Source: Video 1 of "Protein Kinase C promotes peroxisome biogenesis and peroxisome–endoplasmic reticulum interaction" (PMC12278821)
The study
The authors ask which kinase signalling pathways control peroxisome abundance in human cells, and whether protein kinase C (PKC) affects the relationship between peroxisomes and the endoplasmic reticulum (ER). Their approaches include kinase inhibitors, knockouts and live imaging.

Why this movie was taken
It is one of three control movies (Videos 1-3) of live human U2OS cells, made for comparison with three movies of cells treated with the PKC inhibitor Go6983. No inhibitor is described for this one. Cells overexpress ER-mCherry (red, marks the ER) and GFP-SKL (green, marks peroxisomes); green and red signal in the same pixels appears yellow. Single-panel confocal time lapse, one frame collected every 2 s, displayed at 3 frames per second. The file has 95 frames, of which about 51 are distinct, so some are repeats; no clock is printed and the total duration is not stated. Scale bar 5 µm.

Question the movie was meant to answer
In control cells, where are peroxisomes relative to the ER, and how do they move over time?

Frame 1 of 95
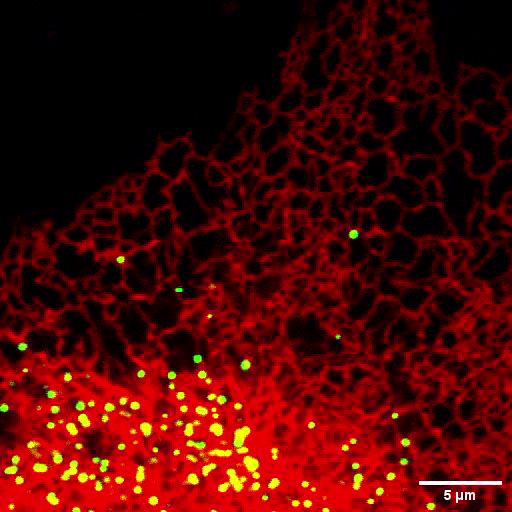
This U2OS cell keeps its peroxisomes, the organelles that oxidise fatty acids and make ether-lipid precursors, embedded in a continuous ER. GFP-SKL carries a peroxisomal targeting signal that the receptor PEX5 recognises, so its concentration in discrete bodies reports working matrix import; ER-mCherry outlines the ER. In other work, ER proteins VAPA and VAPB bind peroxisomal ACBD5, holding the membranes close enough for lipid transfer and restraining peroxisome movement, while microtubule motors occasionally carry peroxisomes over long distances. Phosphorylation can tune VAP binding, which makes a kinase such as PKC a plausible regulator. This control provides the baseline for position and motion.

Here the ER grades from a dense interior, probably perinuclear, to a thin periphery of tubules joined at three-way junctions and reaching the cell edge. Most peroxisomes lie in the dense region, mostly as round bodies, with some elongated or clustered shapes that could be single organelles or unresolved neighbours. The few in the periphery mostly sit on or beside tubules, as expected if they associate with the ER. Overlap in the dense region is weak evidence, because ER signal fills almost all the space there, and confocal resolution cannot show a tether-scale gap anywhere. Mobility cannot be judged yet.

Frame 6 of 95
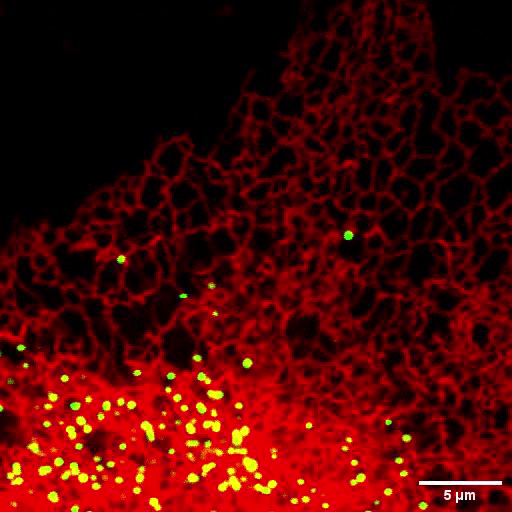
The ER is remodelling faster than its peroxisomes are travelling. Within seconds, many peripheral polygons have changed shape or been subdivided, while the cell edge has barely moved. In other cells such turnover comes from tubules extending and sliding along microtubules and fusing through atlastins; single fusion events are not resolved here.

Most peroxisomes that can be matched stay within about half a micrometre of where they were. One near the left cell edge remains on its tubule junction, while others in the periphery shift 0.3–0.6 µm in different directions, with no shared drift and no clear long run. That fits organelles jostled with, or loosely held by, the moving ER, though crowding or cytoskeletal anchoring could confine them too. The isolated large peroxisome now borders an ER-poor gap, so its contact is uncertain. One small peripheral peroxisome is gone from its place and a faint one has brightened, probably through focus changes, though the first may have moved away.

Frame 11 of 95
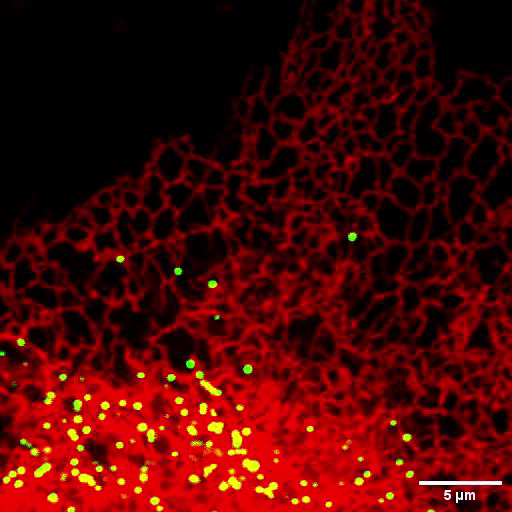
Most peroxisomes remain confined while the ER rearranges around them, but one peripheral peroxisome has probably made a longer move. If it is the same organelle, it shifted about 1.5 µm outward across an ER-poor region, while its neighbours moved only about 0.1–0.6 µm. A displacement this much larger, within seconds, suggests a microtubule motor rather than jostling, though no path was captured and a focus change could mimic it. Its contact with the ER is uncertain now.

The peroxisome on the left-hand tubule junction has barely moved although the polygons beside it were redrawn, consistent with tethering there or with anchoring to the cytoskeleton.

In the dense region, one elongated peroxisomal body now appears as two, and another has become a slanted rod or row about 1.2 µm long. DRP1-driven fission and PEX11β-dependent elongation can produce such shapes in other work, but unresolved neighbours parting or lining up would look the same.

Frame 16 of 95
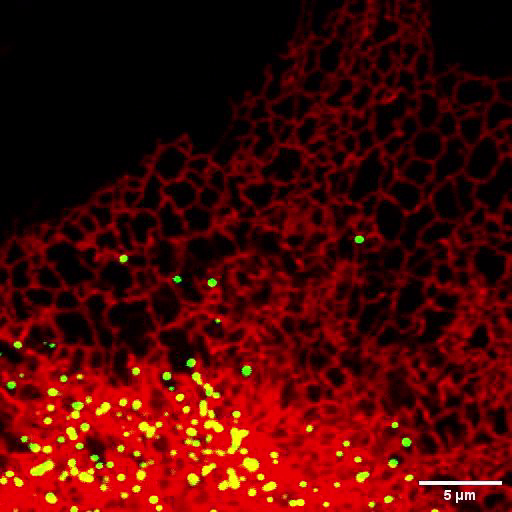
Confinement still dominates: over a few seconds most peripheral peroxisomes shifted only 0.1–0.5 µm, in different directions, while ER polygons around them were redrawn. The peroxisome on the left-hand junction moved about 0.2 µm and still overlaps ER, consistent with a tether that tolerates tubule remodelling. The peroxisome in the ER-poor gap, probably the one suspected of a longer run, moved only about 0.5 µm, back toward the cell interior. Any motor-driven run was therefore brief, or the match was wrong.

The rod at the upper border of the dense region has given way to a slanted row of distinct bodies. DRP1 could have divided an elongated, PEX11β-shaped peroxisome, but abutting peroxisomes separating would look the same; this favours a segmented or clustered structure without deciding between them. Two peroxisomes have appeared near the left border of the dense ER, one faint and broken up; they may have moved laterally or risen into focus.

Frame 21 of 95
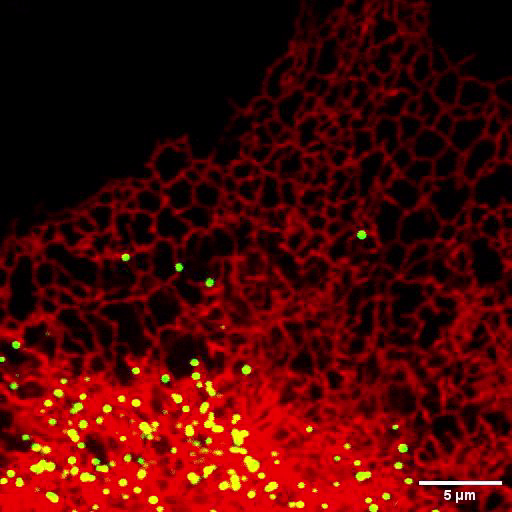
The ER again rebuilds its network while nearly all peroxisomes hold their places, so confinement survives another round of tubule turnover. Peripheral polygons have been redrawn, a thin tubule now projects toward the cell edge at the upper right, and hazy mid-cell ER now reads as separate tubules, though a small focus change could sharpen it too.

The peroxisome on the left-hand junction moved less than 0.2 µm, and most others less than 0.5 µm. The suspected runner in the ER-poor gap moved most, about 0.7 µm outward, and now lies beside a tubule. Having gone inward before, it looks more like an organelle wandering between contacts than a sustained motor run, but contact is inferred from proximity alone.

The slanted row at the upper border of the dense region now shows clearer gaps between its bodies. That suits separate peroxisomes moving apart, whether old neighbours or recent fission products. A faint peroxisome near the left border has vanished, most simply by leaving focus. The small one above the dense ER has dimmed too, but it also moved about 0.5 µm toward the dense ER, its third inward step in a row, which hints at directed motion.

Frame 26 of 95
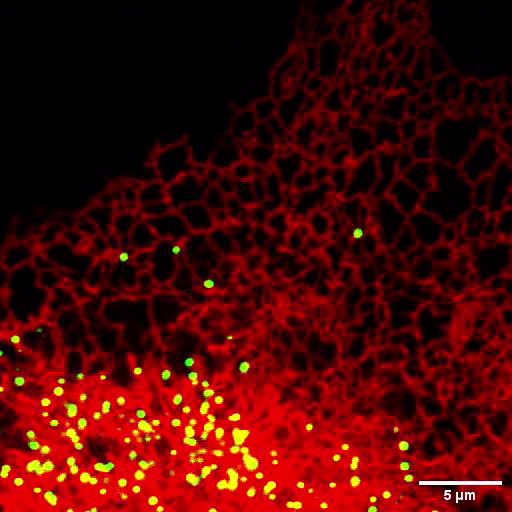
One peripheral peroxisome makes the clearest excursion so far while its neighbours stay confined. The organelle that is probably the suspected runner shifted about 1.1 µm toward the cell edge in one recorded step and still abuts the ER, now near the top of the polygon side it sat beside before. After its earlier 0.7 µm outward shift, this weakens my reading of aimless wandering. A kinesin carrying it along a microtubule that also supports the tubule would fit, and so would sliding of the tubule with the peroxisome attached. Its path was not captured.

The small peroxisome above the dense ER, bright again, moves the other way, about 0.8 µm further inward. If it is the same organelle throughout, it has now made four inward steps in a row, about 1.7 µm over 8 s in nearly a straight line. That is the best candidate for directed transport in this cell; dynein moving along a microtubule is a plausible cause, and peroxisomes do use both motors (PMC5888202), but sliding ER could also carry it.

The other isolated peroxisomes, including the one on the left-hand junction, moved only about 0.1–0.3 µm, although the ER changed extensively. Near the upper right edge, tubules that divided neighbouring polygons are gone, leaving a larger opening, and the projecting tubule has withdrawn or folded into the edge network. Long moves thus seem selective rather than driven by general ER flow.

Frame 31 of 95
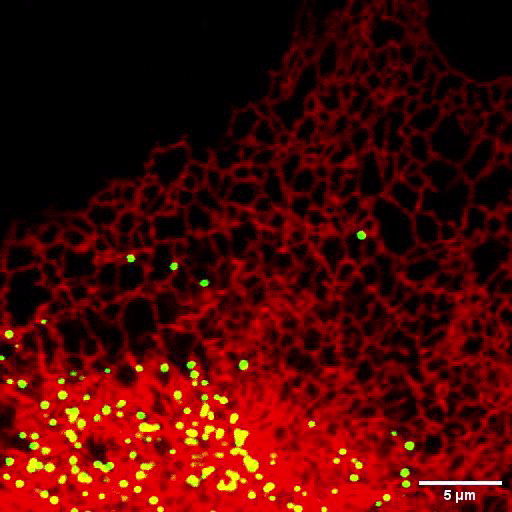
The far-moving peroxisome reverses, so its outward shift was not the start of a sustained run. If it is the same organelle, it returns about 1.0 µm toward the cell interior, close to where it sat before the previous jump, and still lies near a thin tubule. Opposing kinesin and dynein activity could produce this, as could a tubule sliding back and forth with the peroxisome attached; I now favour local back-and-forth motion over directed delivery to the edge.

The other isolated peroxisomes, including the one on the left-hand junction, moved only about 0.2–0.4 µm. Around them the ER was rebuilt: a wide polygon above the dense region became a narrower oval, and a larger opening formed beside the right-hand peroxisome. A hazy, possibly sheet-like ER patch farther right now looks more reticular, though focus could contribute. The small peroxisome that had been heading inward above the dense ER has disappeared, probably out of focus, so where its run ended is unknown.

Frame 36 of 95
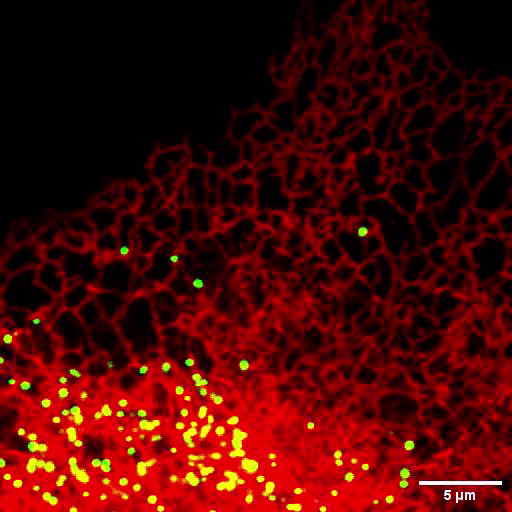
Confinement loosens slightly for one peroxisome without becoming transport. The leftmost of the three peroxisomes in the upper-left periphery, probably the one I placed on the left-hand junction, shifts about 0.6 µm toward the cell edge, its largest move so far. It now borders an open polygon beside ER, so my idea of stable tethering at a fixed junction needs softening. It may have moved with a remodelling tubule or along a microtubule, and a brief release is also possible.

Its two neighbours, including the suspected runner, move only about 0.4–0.5 µm in different directions, with no renewed long run. Both the right-hand peroxisome and the large one at the upper border of the dense ER stay within about 0.2 µm, even though the ER between them is extensively redrawn. Closely spaced parallel tubules with few cross-links now lie above the left-hand group. Such persistence suggests that tether turnover or cytoskeletal anchoring can hold a peroxisome without a fixed ER geometry.

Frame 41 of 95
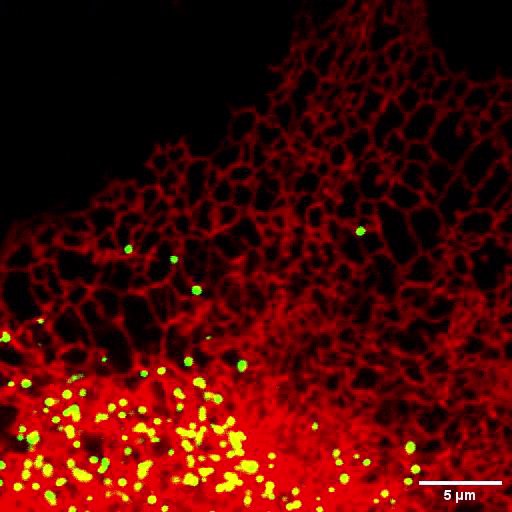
Most peroxisomes fall back into tight confinement while the ER rewires around them. The leftmost of the upper-left trio, which had loosened, moves only about 0.3 µm; its middle neighbour barely moves, and the third drifts about 0.4 µm inward. The parallel tubules above this group now form more closed polygons, as new cross-links between tubules would produce. The right-hand peroxisome stays within about 0.2 µm as its polygons are redrawn, further support for a hold that outlasts any one ER geometry.

Motion is larger in the stacked pair at the lower right of the dense ER: one member shifts about 0.7 µm, the other about 0.3 µm, and their spacing widens slightly. They behave as separate organelles, perhaps moved by local ER or motors.

In the slanted row, bodies that had parted now abut or overlap again. Because mature mammalian peroxisomes are not known to fuse fully, shuffling neighbours explain this better than my earlier fission alternative. A faint small peroxisome appears above the dense ER, probably by entering focus.

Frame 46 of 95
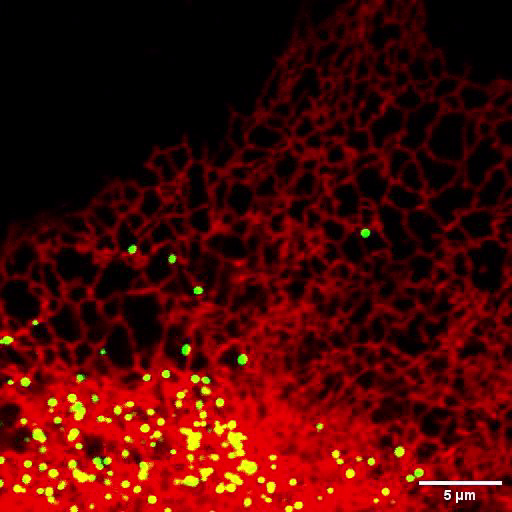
Most peroxisomes stay confined while the ER redraws its polygons, but two near the dense ER make larger local moves in a single recorded step. One at its upper border shifts about 0.7 µm toward the periphery and now lies in an ER-poor opening beside a tubule; its large neighbour moves only about 0.4 µm. Sliding with a tubule or a brief motor-driven step could explain this. By contrast, the upper-left trio and the right-hand peroxisome move about 0.1–0.3 µm, although tubules around them are extensively rearranged.

The second is the large peroxisome just above the stacked pair at the lower right, which shifts about 0.7 µm away from them. The pair itself draws slightly closer, from about 0.9 to 0.7 µm, so its earlier widening did not continue; three organelles moving differently within 2 µm argues against one local ER flow carrying them all.

Below the upper border, one elongated body is replaced by two distinct ones. DRP1-driven fission is possible, but no constriction was captured, and touching neighbours parting remains equally plausible. The faint small peroxisome above the dense ER vanishes again, probably out of focus.

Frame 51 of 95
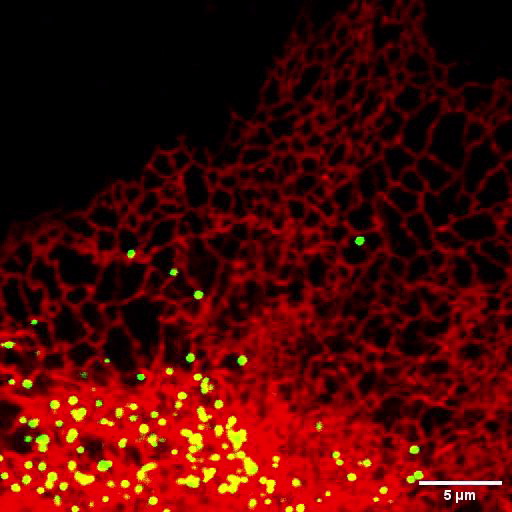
Confinement loosens across several peroxisomes in one recorded step, and the larger moves partly reverse earlier ones. The middle member of the upper-left trio shifts about 0.8 µm inward along its tubules, while its neighbours move only about 0.3 µm. The right-hand peroxisome, until now the steadiest in the periphery, moves about 0.6 µm inward and sits on the rim of a rounded ER polygon, so its anchoring is looser than I suggested. Most peripheral shifts point inward, but they are unequal and the large upper-border peroxisome barely moves, which argues against whole-field drift.

The peroxisome that stepped outward from the upper border comes back about 0.5 µm, and the large one above the lower-right pair returns about 0.9 µm, though it still lies about 1.4 µm from the nearer of the two, which now abut. Such reversals fit tethering to shifting tubules or alternating motors better than sustained transport. At the upper border, three separate bodies now abut, probably by crowding together rather than fusing.

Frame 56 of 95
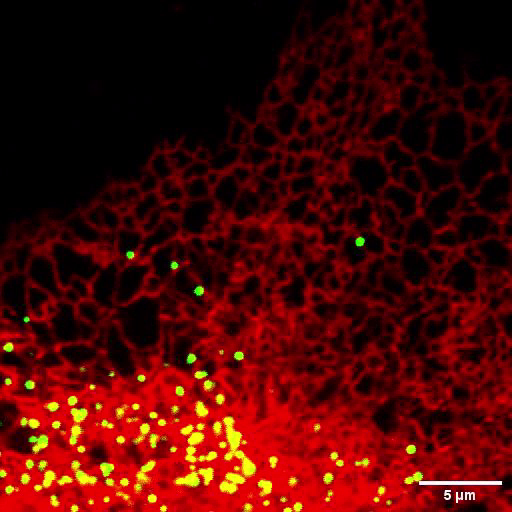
Confinement tightens again as the ER rewires, and one of the last step's larger moves partly reverses. The middle member of the upper-left trio shifts about 0.45 µm outward, recovering roughly half its inward excursion, while its neighbours move about 0.1–0.3 µm. Back-and-forth motion of a tethered tubule, or alternating motors, remains a better fit than net transport.

The right-hand peroxisome keeps its new inward position to within about 0.1 µm, although the rounded ER rim that ran beside it has become faint and altered. Its earlier step therefore looks like a move between resting sites. Cytoskeletal anchoring or a contact with dim or out-of-plane ER could hold it. Farther out, a large ER opening has formed, and the mid-cell haze has partly resolved into reticular ER.

At the upper border, the abutting trio has regrouped into one elongated body and a rounder neighbour, more consistent with reshuffling than with lasting fusion. A faint small peroxisome nearby probably entered focus.

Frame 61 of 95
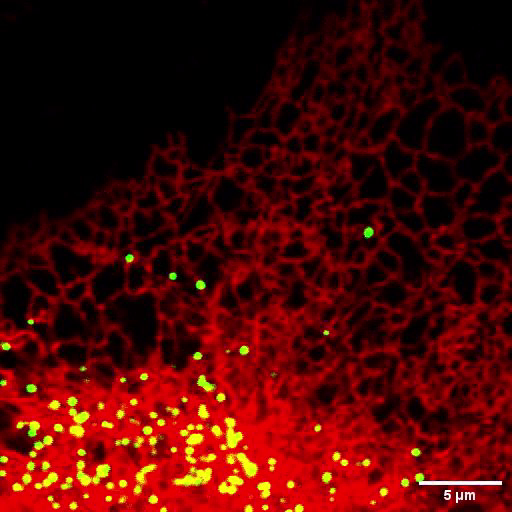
The right-hand peroxisome leaves its apparent resting site, so its hold there was temporary. It shifts about 0.8 µm outward in one recorded step, reversing its earlier inward move; it now sits near newly arranged tubules, though contact is uncertain. The middle member of the upper-left trio goes the other way, about 0.6 µm inward, its third reversal in a row, while its inner neighbour moves about 0.4 µm outward and the leftmost barely moves. Such unequal, opposed steps rule out simple field drift and fit short tethers on shifting tubules or alternating motors.

Two bodies at the upper border shift 0.4–0.5 µm in the same direction along it, perhaps carried by local ER flow. Below them, the elongated body and its rounder neighbour now abut as one bent shape, more reshuffling.

The ER meanwhile divides a large polygon above the right-hand peroxisome with a new tubule. A small peroxisome appears in the mid-cell ER, most likely by entering focus, since no nearby organelle could supply it by a short move.

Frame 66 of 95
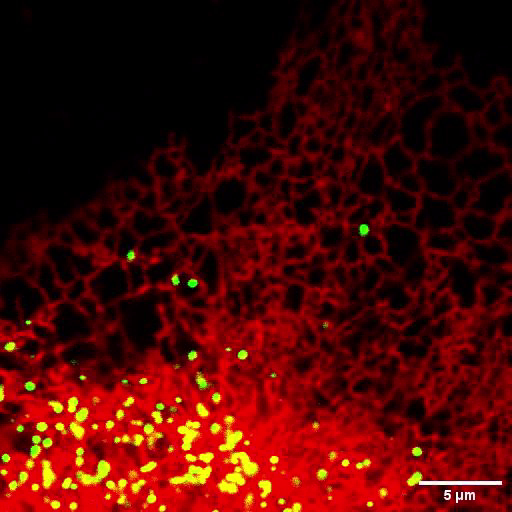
Confinement tightens again, though two peroxisomes of the upper-left trio draw together. The inner one shifts about 0.45 µm toward its middle neighbour, which drifts about 0.25 µm inward, so their spacing falls from about 1.7 to 1.1 µm while the leftmost barely moves. Both lie near ER tubules that were rearranged, so a shared, shifting tubule could have brought them closer; independent jostling or motor steps are equally possible. The middle one continues inward rather than reversing a fourth time, so its motion is irregular rather than a regular oscillation.

The right-hand peroxisome moves only about 0.3 µm and now borders a small ER polygon, with a rounder opening beyond it, as if settling at a new site. In the lower-right group, two bodies that were about 1 µm apart now abut as one elongated shape, probably a touching pair rather than an elongated organelle. The small mid-cell peroxisome fades after shifting about 0.5 µm, consistent with leaving focus.

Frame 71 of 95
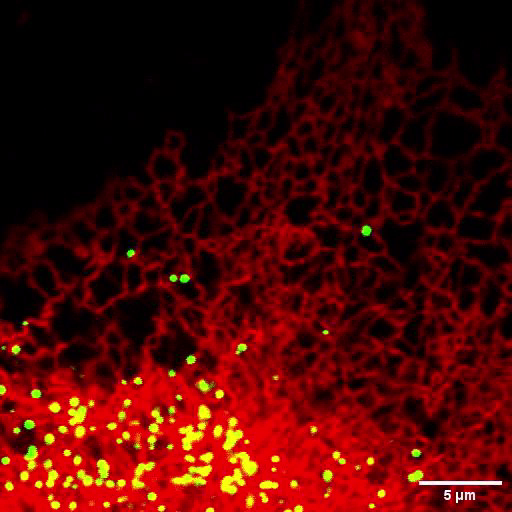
The inner and middle peroxisomes of the upper-left trio keep converging. In one recorded step the inner one moves about 0.55 µm toward its partner, cutting their spacing from about 1.1 to 0.7 µm, while the middle and leftmost barely move. Because one organelle does most of the approaching, a tubule carrying both is less likely than I suggested; a brief motor step, or sliding along ER beside a more firmly held neighbour, fits better. They remain two bodies.

The right-hand peroxisome shifts only about 0.15 µm although its small ER polygon is reshaped, supporting my reading that it has settled. At the upper border, the large peroxisome moves about 0.45 µm outward and now touches a small body, probably the separate one that lay about 0.9 µm away, so chance encounter explains the pair better than budding. An ER-poor opening widens nearby, yet the peroxisome on its rim moves only about 0.25 µm. The faded mid-cell peroxisome brightens again about 0.45 µm inward, consistent with refocusing.

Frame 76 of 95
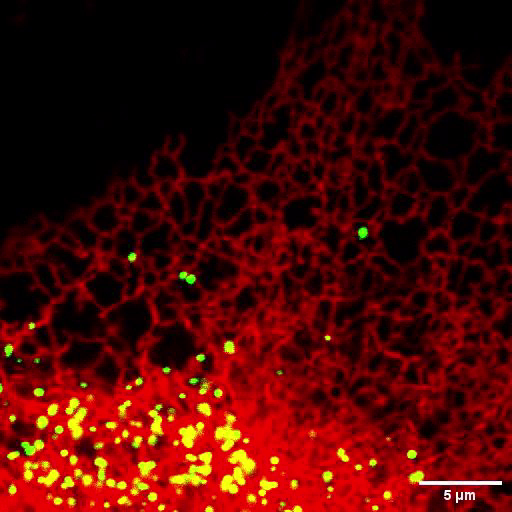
The two converging peroxisomes of the upper-left trio now travel together, reviving the shared-carrier explanation I had played down. In one recorded step the middle one shifts about 0.6 µm inward and its inner partner about 0.35 µm the same way, so they abut at about 0.5 µm spacing, still as two bodies. A moving tubule holding both, adhesion between them or motors on one microtubule could explain this; their leftmost neighbour moves only about 0.25 µm.

At the upper border, the large peroxisome moves about 0.75 µm along the dense ER while the one on the rim of the ER-poor opening moves about 0.6 µm toward it, so local ER flow in one direction cannot carry both. The small body that touched the large one is no longer distinct, probably hidden by overlap or out of focus.

The right-hand peroxisome again moves only about 0.2 µm, although the ER beside it now encloses a more clearly bounded opening. The mid-cell ER patch also becomes more reticular, though focus may contribute.

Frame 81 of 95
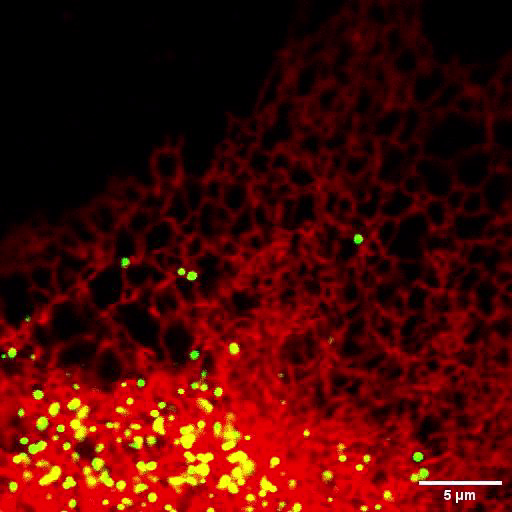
The abutting pair in the upper-left trio loosens again, so any adhesion between them was at best brief. In one recorded step their spacing widens from about 0.5 to 0.7 µm, although each moves only about 0.3 µm, both slightly outward; a shared ER or microtubule support remains possible without a firm link.

The leftmost neighbour shifts about 0.5 µm and now sits on the rim of an open ER polygon. The right-hand peroxisome moves about 0.5 µm inward, so my reading that it had settled was too strong.

At the upper border, the large ER-poor opening contracts as surrounding ER closes in. The peroxisome on its rim moves about 0.4 µm away from the large one, which shifts about 0.3 µm the other way, partly reversing their approach. At the lower right of the dense ER, the touching pair parts into two bodies again; they were already separate organelles earlier, so this is neighbours parting rather than fission. The small mid-cell peroxisome fades while peripheral ER also blurs, favouring a focus shift over loss.

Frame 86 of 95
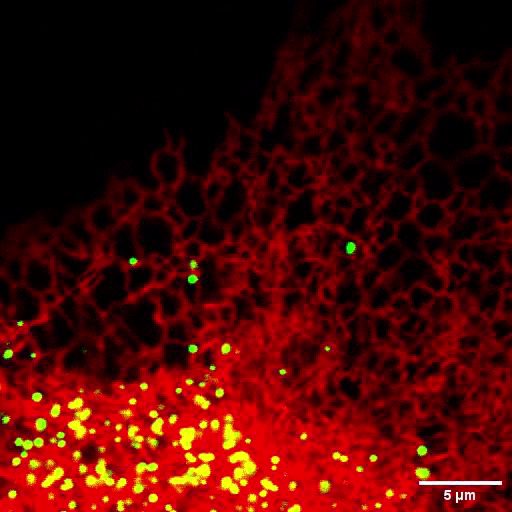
The converging pair in the upper-left trio pivots rather than separating. Judged by size, the smaller peroxisome swings about 0.85 µm around its larger partner, which moves only about 0.2 µm, and their spacing grows modestly to about 0.9 µm. A firmly held peroxisome with a neighbour sliding along nearby ER tubules would fit, as would a brief motor step; one rigid carrier moving both would not. The leftmost of the trio moves about 0.5 µm inward and the right-hand one about 0.7 µm inward, continuing its last step, so neither is fixed, yet neither makes a long run.

The ER meanwhile redraws most peripheral polygons, and tubules now subdivide the large opening beyond the right-hand peroxisome. Peripheral tubules sharpen as two faint mid-cell peroxisomes brighten, supporting my focus explanation for their fading. The one nearer the right-hand peroxisome also keeps creeping toward the cell interior, now about 1.4 µm from where it was 8 s ago, so not every peroxisome here moves back and forth.

At the lower right of the dense ER, the two neighbouring bodies abut again as one compact shape.

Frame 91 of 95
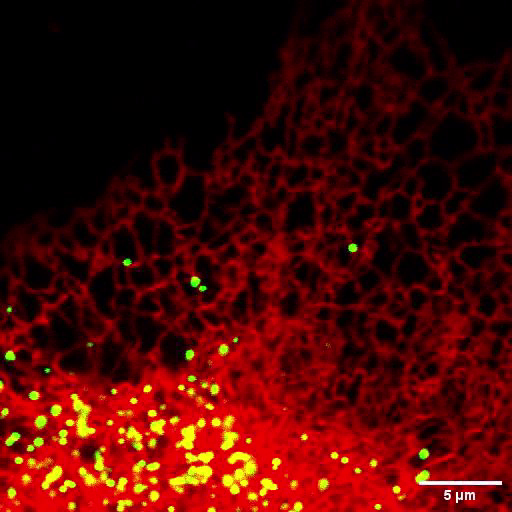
The smaller peroxisome of the upper-left pair keeps circling its larger partner, the most mobile behaviour in an otherwise confined population. Judged by size, it moves about 1.5 µm from the outer to the inner side in one recorded step, while the larger one shifts only 0.2 µm and their spacing tightens to about 0.6 µm. A transient tether between them, or a motor-driven pass along a neighbouring track, could explain this; if the two exchanged places unnoticed, each moved about 1 µm or less.

The leftmost peroxisome moves about 0.4 µm outward, and the right-hand one pauses (about 0.15 µm) after its two inward steps, although ER polygons around both are redrawn. New tubules also subdivide the large opening above the leftmost peroxisome.

The two small mid-cell peroxisomes nearly vanish while peripheral ER stays sharp. This weakens my whole-field focus explanation; individual movement out of the optical section is likelier.

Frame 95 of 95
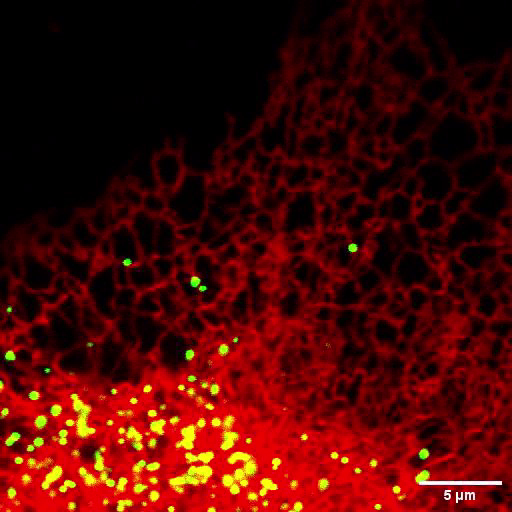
Nothing visibly changed over this interval. The ER, which redrew its polygons in every earlier comparison, is identical down to fine tubules, and every peroxisome holds its place, including the small one beside its larger partner. The closing images are therefore repeats of one recorded moment, so this stillness is not evidence of tighter tethering or halted motors.

The last recorded state still answers the movie's question. Most peroxisomes lie within the dense, probably perinuclear ER, and the few peripheral ones sit on or near tubules. Over the movie, which spans about 36 s, most isolated peroxisomes made sub-micrometre, often reversing moves while the ER rewired. Steps of 1 µm or more came mainly from the middle one of the upper-left trio, and two small peroxisomes crept steadily inward by about 1.5 µm each, so short directed runs do occur, but none was long-range. Dynamic ER tethers, such as ACBD5–VAP contacts, probably contribute, but cytoskeletal anchoring or crowding could also confine the rest. This movie alone cannot show whether PKC regulates any of these.

